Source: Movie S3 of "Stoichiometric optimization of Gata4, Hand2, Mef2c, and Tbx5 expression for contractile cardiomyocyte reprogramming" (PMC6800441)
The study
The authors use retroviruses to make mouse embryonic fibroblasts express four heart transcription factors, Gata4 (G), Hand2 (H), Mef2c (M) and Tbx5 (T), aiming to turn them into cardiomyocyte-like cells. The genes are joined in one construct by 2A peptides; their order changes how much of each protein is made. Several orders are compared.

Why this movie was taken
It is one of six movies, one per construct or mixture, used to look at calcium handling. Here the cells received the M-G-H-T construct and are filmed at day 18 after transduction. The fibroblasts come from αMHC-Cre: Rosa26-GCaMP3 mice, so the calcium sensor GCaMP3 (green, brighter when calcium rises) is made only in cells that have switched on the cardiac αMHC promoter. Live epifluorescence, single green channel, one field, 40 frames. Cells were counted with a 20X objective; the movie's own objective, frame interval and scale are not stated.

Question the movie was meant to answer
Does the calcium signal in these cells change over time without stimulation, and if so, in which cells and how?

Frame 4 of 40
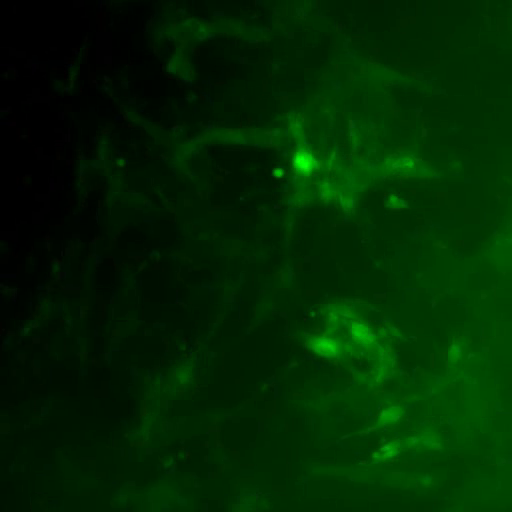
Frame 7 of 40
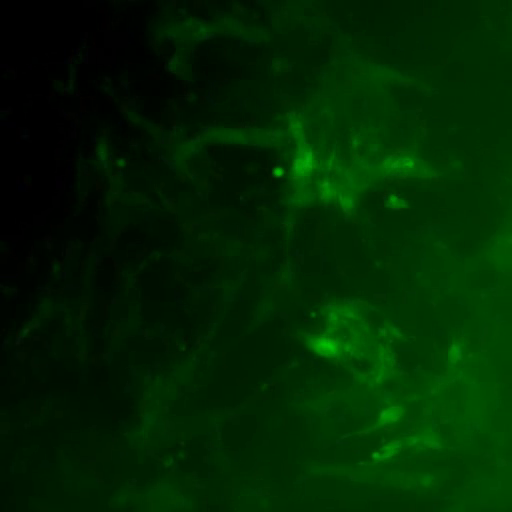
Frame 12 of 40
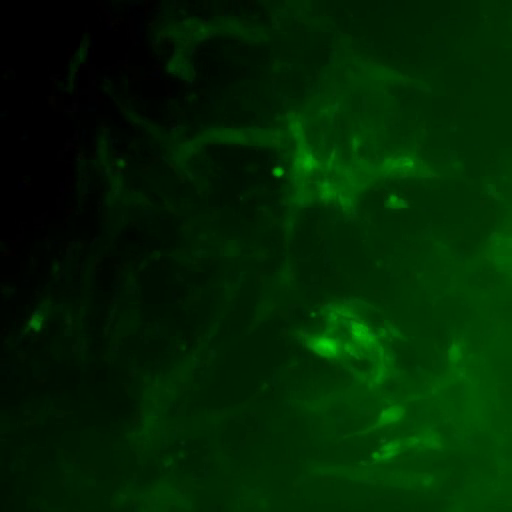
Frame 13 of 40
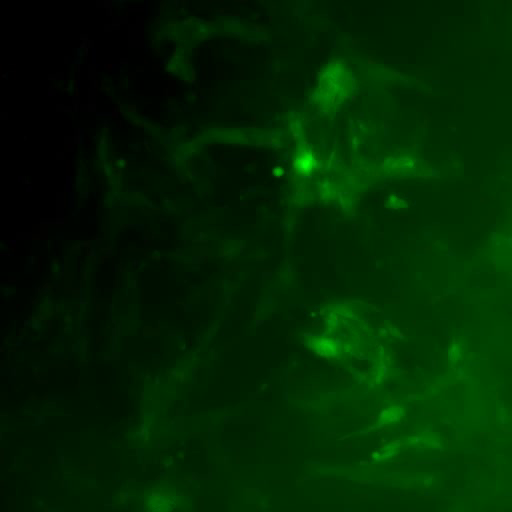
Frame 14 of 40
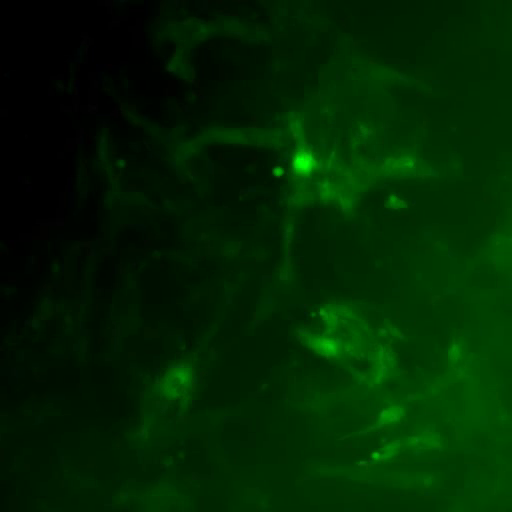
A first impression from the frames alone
Each large calcium release is followed by a weaker release a few frames later. The frames show large peaks at 5, 14, 23 and 34. After each one the spot clears and then brightens weakly in the same place: at 7 (and again at 9), at 17, at 27 and at 37. The notes treat the weak events as unrelated. Taken together they look like one repeating motif: a big release, clearance, then a small after-release. Calcium oscillators are known to produce such mixed-amplitude patterns when stores refill only partly before release sites recover. That this explains the spot is inference; two overlapping cells with different amplitudes could look the same.

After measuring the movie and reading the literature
Small calcium echo partly comes from overlapping light
A spot that seemed to fire big calcium pulses each followed by a small echo has extra small flashes before and after, and at least 7 of its 11 measurable small flashes have a different shape from the big ones, so two overlapping sources explain it better than one cell that refills its stores.

These are fibroblasts being pushed towards heart muscle; a calcium sensor is present only where a cardiac promoter has switched on. The first reader saw a spot fire strongly at frames 5, 14, 23 and 34, clear, then brighten weakly, and suggested a large calcium release followed by a small after-release.

What cannot be tested comes first. There is no membrane marker, no store measurement and no frame interval, and only four large events. Neither cell identity nor store refilling can be decided from this movie.

The flashes are real: all four large and all five listed weak events are in the trace. But the list was incomplete. Weak flashes also occur at 1, 19, 30, 32 and 39, and one precedes each of the four large events by 1-3 frames.

Do weak and large flashes share a place? Large events are compact as they rise and fall; weak ones are mostly a slanted streak reaching south-west. I rebuilt each frame from large-event footprints of other cycles. Unexplained variance was 2-9% in nine large-event frames and 13-57% in eleven weak frames. Dimness alone worsens a fit, so I dimmed real large-event frames to match and added measured noise. Seven of eleven weak frames exceeded 95% of these controls; four (9, 10, 19, 37) did not. My first version claimed all of them; that was too strong.

Timing gives the motif little help. A weak flash comes 2-3 frames after every large one, but weak flashes are so frequent that 19 of 28 rotations of their timing give a mean delay as short. A looser null gave P=0.026, so a modest dependence remains possible.

Other movies are mixed. Movie S1 shows more small-after-large than expected (62 of 114, P=0.0045, uncorrected), S2, S4, S5 and S6 do not. In S1 the excess is in spots whose small and large events differ in shape. Against my reading, another spot in this movie has every large event followed by a small one, and the two shape-matched spots together give P=0.033.

The best reading, about 70%, is that two sources with different rhythms overlap in a wide-field image. Two release sites in one cell remain possible. The paper counts GCaMP3-positive cells in Figure 3C and I found no calcium trace there or in the supplement text. The nearest work I opened recognises that a region of interest mixes overlapping sources, and alternation of large and small transients is long studied within single cells. What remains is one ordinary example of a measurement confound.

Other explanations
1. One cell with a strong release site and a separate weak site (about 17%). For: footprints touch, the large footprint moves. Against: no timing link beyond chance. Cannot be excluded without a membrane marker.
2. Same-site after-release by partial store refilling, the first reader's idea (about 10%). For: 4 of 11 weak frames fit a dimmed large event; latency 2-3 frames in 4 of 4 cycles (P=0.026 with the loose null, 4 of 28 rotations); alternation at another S3 spot and in S1. Against: 7 of 11 weak frames have another shape; weak events also precede all 4 large ones; no excess in 4 of 5 other movies. No test of store refilling exists here.
3. Noise, focus, drift or compression (about 3%). Against: weak peaks 29-68 grey levels versus quiet-frame rms 2.3-5.0. Blocks do affect the outlines at 27, 30, 32.
4. Scatter from the large blob at (84,333), peaking at 13, 22, 29, 37: could touch only frame 37; rejected for the rest.

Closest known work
Nearest: PMC5871355 (opened, passages; CNMF-E) states that ROI analysis does not effectively demix overlapping neurons. Same: overlapping calcium sources merge in one region. Differs: neurons, microendoscope, full demixing. Left as new: only that this spot is an example in reprogrammed fibroblasts.
PMC3935923 (opened, passages): fibroblasts reprogrammed with Hand2, Nkx2.5, Gata4, Mef2c, Tbx5; flashing GCaMP5 cells counted from 10-s movies. Same readout; the passages I read show no large-small sequence.
PMC3563653 (opened, passages): model of calcium alternans from store load and ryanodine-receptor refractoriness. Same: mechanism proposed. Differs: computational rabbit myocyte, rapid pacing.
PMC7058634, PMC8539281 (search abstracts only): cardiac calcium oscillation theory; alternans.

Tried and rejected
Claim that all weak frames have a different footprint: withdrawn, the matched-brightness control supports 7 of 11. Claim that no other movie shows an excess: withdrawn, S1 does. Link from the weak source to a thin process one frame later: lag+1 correlation 0.26 and 0.38, circular-shift rank 7/40 and 2/40, with a dark gap between; too weak and post hoc. South-west minus north-east halo subtraction: unreliable because the large footprint moves. Weak peaks unmixed under large ones: unreliable because of saturation and halo, so the final timing test leaves them out.

